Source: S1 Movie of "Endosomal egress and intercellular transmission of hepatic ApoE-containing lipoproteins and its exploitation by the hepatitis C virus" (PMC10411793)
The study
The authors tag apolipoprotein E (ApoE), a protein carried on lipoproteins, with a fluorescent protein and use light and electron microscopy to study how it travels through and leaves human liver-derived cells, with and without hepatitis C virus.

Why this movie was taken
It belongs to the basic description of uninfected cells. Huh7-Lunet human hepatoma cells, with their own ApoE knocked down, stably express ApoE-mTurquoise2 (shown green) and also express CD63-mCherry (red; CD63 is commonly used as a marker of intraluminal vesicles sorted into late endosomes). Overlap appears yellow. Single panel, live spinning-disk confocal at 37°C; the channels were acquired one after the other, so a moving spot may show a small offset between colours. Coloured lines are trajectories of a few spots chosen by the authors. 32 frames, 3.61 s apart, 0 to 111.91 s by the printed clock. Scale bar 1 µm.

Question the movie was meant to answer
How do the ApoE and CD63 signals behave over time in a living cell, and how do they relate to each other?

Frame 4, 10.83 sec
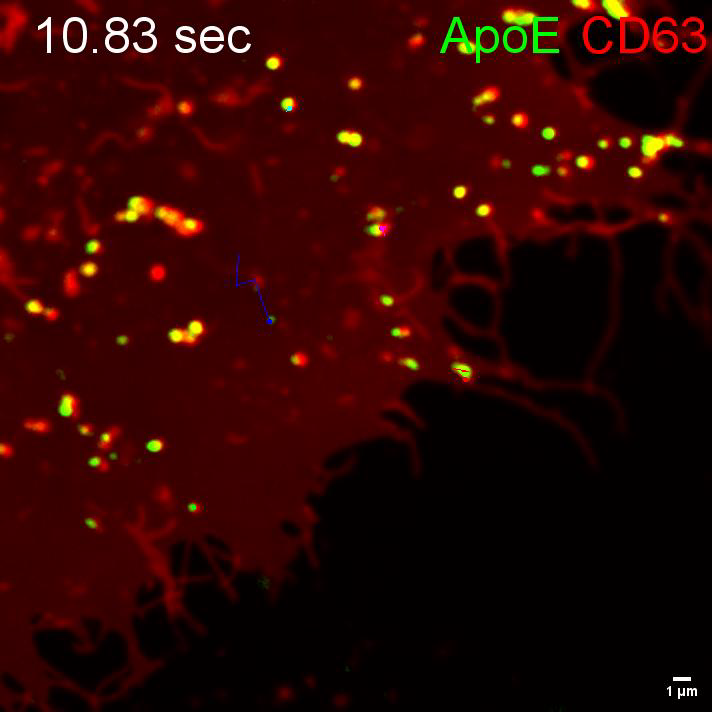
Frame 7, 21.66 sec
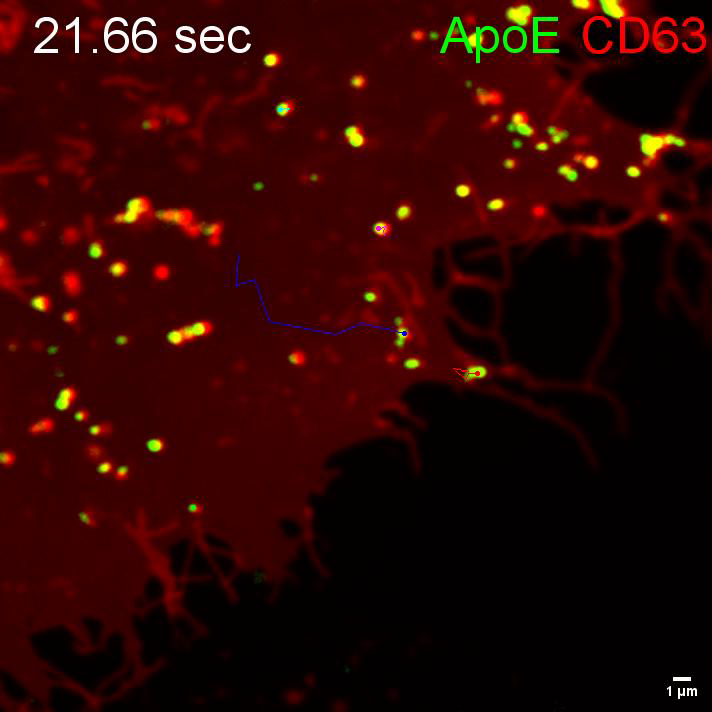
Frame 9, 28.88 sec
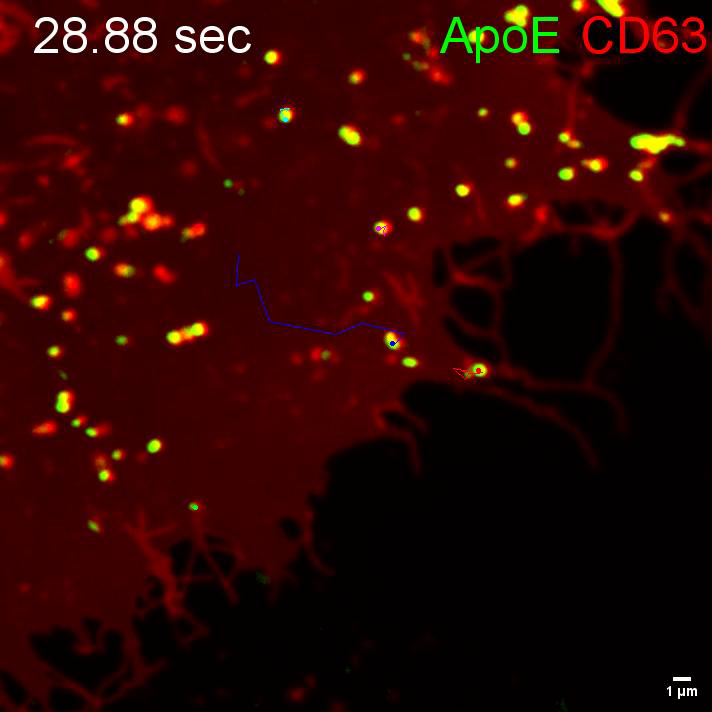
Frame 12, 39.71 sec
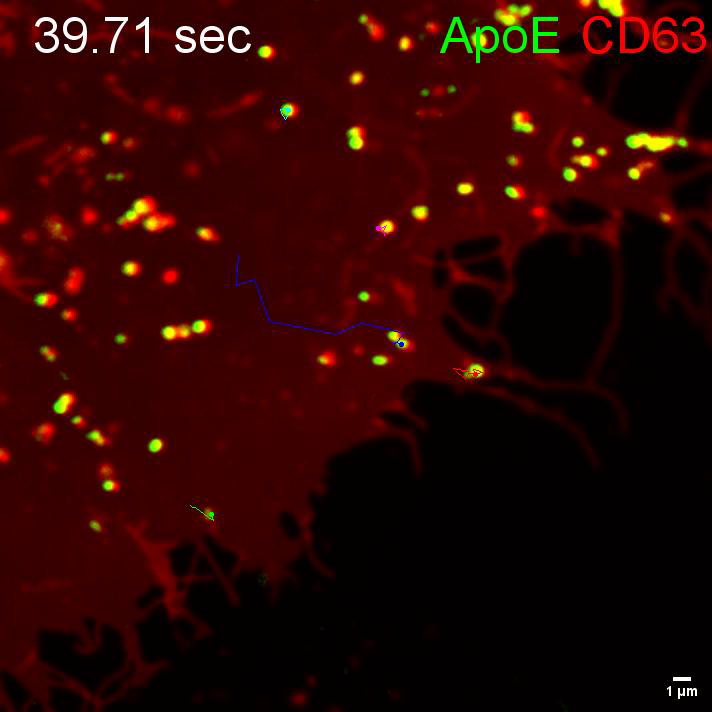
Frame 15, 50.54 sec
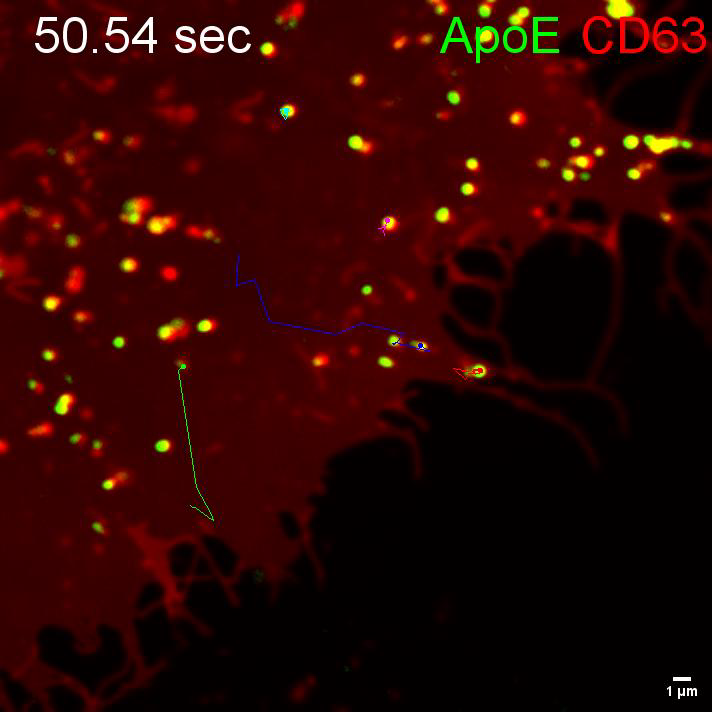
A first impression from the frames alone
An untraced, ApoE-rich, CD63-poor spot appears to run about 10 µm inward. Seen: a small ApoE spot lies near the upper traced body at 18 s. Similar spots lie progressively further inward at 22, 25 and 29 s. After a jump of roughly 5 µm, one stands above the chain at 32-43 s. Its CD63 is weak or absent even where it nearly stops. Sequential acquisition should separate the markers mainly during motion, so lag alone does not explain this. Inference: a CD63-poor ApoE carrier moves toward the cell centre. ApoE-only spots would then not all be outward secretory carriers, and internalised ApoE or an early endosome becomes a candidate. The notes describe long runs mainly for traced spots.

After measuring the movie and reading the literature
Inward ApoE spot shows CD63 when it pauses
A small ApoE spot, travelling with a dimmer one, appears to run about 14 µm into the cell; it looks free of CD63 while moving, but CD63 is on it at both of its two pauses, so the missing CD63 is best explained by the two colours being imaged one after the other.

First, what could not be tested: the order of the channels is not stated, the spot has no endosome marker other than CD63, and this is one event in one cell. One control also came out weaker than hoped, as given below.

The reader saw an untraced ApoE spot run inward and thought CD63 was weak or absent even when it nearly stopped. The run is there, but made by two spots. The brighter can be followed through frames 5-9, then reappears after a 5.5 µm gap in frame 10. The likeliest track covers 13.7 µm net and goes from 6 to 19 µm from the cell edge. Identity across frames 7-8 and across the gap is inferred.

CD63 is on the bright spot at 2 of 2 pauses. Red is 9 and 18 in motion (frames 6 and 7), then 84 at the frame 8 pause and 96 at the frame 11 pause, while ApoE brightness hardly changes between frames 6 and 8. Red is at those sites only when the spot is: 18-84-31 and 46-96-47 in successive frames. Nearby background reaches such values in 0 of 6,277 and 0.13% of 2,246 positions. In frames 6 and 9, red lies behind the spot on its path. The level is low: in the bottom quarter for spots of similar ApoE brightness, and weak in frames 10 and 12. "CD63-low" is fair; "CD63-absent" is not.

Other spots in the movie partly agree. Of 22 that arrived by a jump with low red, 11 showed clear red one frame after stopping, whereas none of 48 that arrived with red lost it. But 10 of the 22 stayed low, so some green-only spots may be truly CD63-negative. Transient red peaks lay on the jump path in 31 of 112 arrival frames and 9 of 112 departure frames, yet a path turned by 90° gave 21, so for the population the lag is only suggestive. In S2 mock, spots lacking red fell from 17% on arrival to 9% a frame later.

The best reading is an ApoE-CD63 endosome, CD63-low, moving inward, whose colours separate in motion because they were taken in turn. Motor and compartment are inferred. Two-way endosome movement is known (PMC9845747; PMC7737607). The paper shows only an outward example (S6B) and finds re-internalised ApoE rare (Fig 2C), although CD63-negative ApoE does occur in recipient cells (Fig 4E).

The dim companion stays undecided. Green-only moving spots in this movie should be scored for CD63 only once they stop.

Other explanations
1. Bright spot truly CD63-negative (early endosome with internalised ApoE, or a Golgi carrier). For: low red in frames 6, 7, 10 and 12. Against: red at 2 of 2 pauses. About 5%.
2. The two spots swapped between frames 7 and 8, so that a CD63-negative and a CD63-positive one were mixed. For: they travel together. Against: one would dim from 116 to 31 (filtered green) in one interval; the frame 11 object is CD63-positive anyway. About 8%.
3. Unrelated spots strung together, most likely across the frame 9-10 gap. For: a 5.5 µm gap with nothing between. Against: ordered positions, one vanishing as the next appears, a two-spot group at both ends. About 9%. Even so, each segment would hold a pause with CD63.
4. Chance red body under a pause. Against: 0 of 6,277 and 0.13% of 2,246 local background positions. Under 1%.
5. Static channel offset: 2 px, allowed for; rejected.
6. Green bleed-through or video colour compression: equal green brightness gave red of 9-18 and 84; rejected as the main cause.

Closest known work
PMC10411793 (source, opened): same cells and markers; directed ApoE-CD63 transport, outward example only.
PMC9845747 (review, opened): late and other endosomes move both ways along microtubules with stops. Same behaviour, not ApoE. Nearest for what remains.
PMC7737607 (opened): dynein-driven retrograde transport of late endosomes, in endothelial cells; a mechanism not tested here.
PMC3251589 (opened): in HuH7 cells ApoE taken up from lipoproteins stays in EEA1/LRP1-positive, LAMP-1-negative endosomes. The rival route; there ApoE was fed from outside. It also notes a small offset from a delay between colour channels in its live imaging.
Left as new: only one untraced inward example.

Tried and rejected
First stationary-spot calibration was contaminated by the drawn trace lines; redone with those areas excluded. Averaged red profile along jumps was broad from neighbours; replaced by transient peaks, whose medians of 0.67 and 0.05 I first took as strong. The rotated-path control (31 against 21 of 112 in the arrival frame, 9 against 9 in the departure frame) shows they are only suggestive. S2 mock jump counts (502 toward the nucleus, 573 away; lag medians 0.50 and 0.00) probably include many chance pairs, as the colchicine cell still gave 0.042 jumps per spot-frame against 0.076 and a lag median of 0.67; they are not used as evidence of directed transport. S1 gave 32 inward and 47 outward jumps.

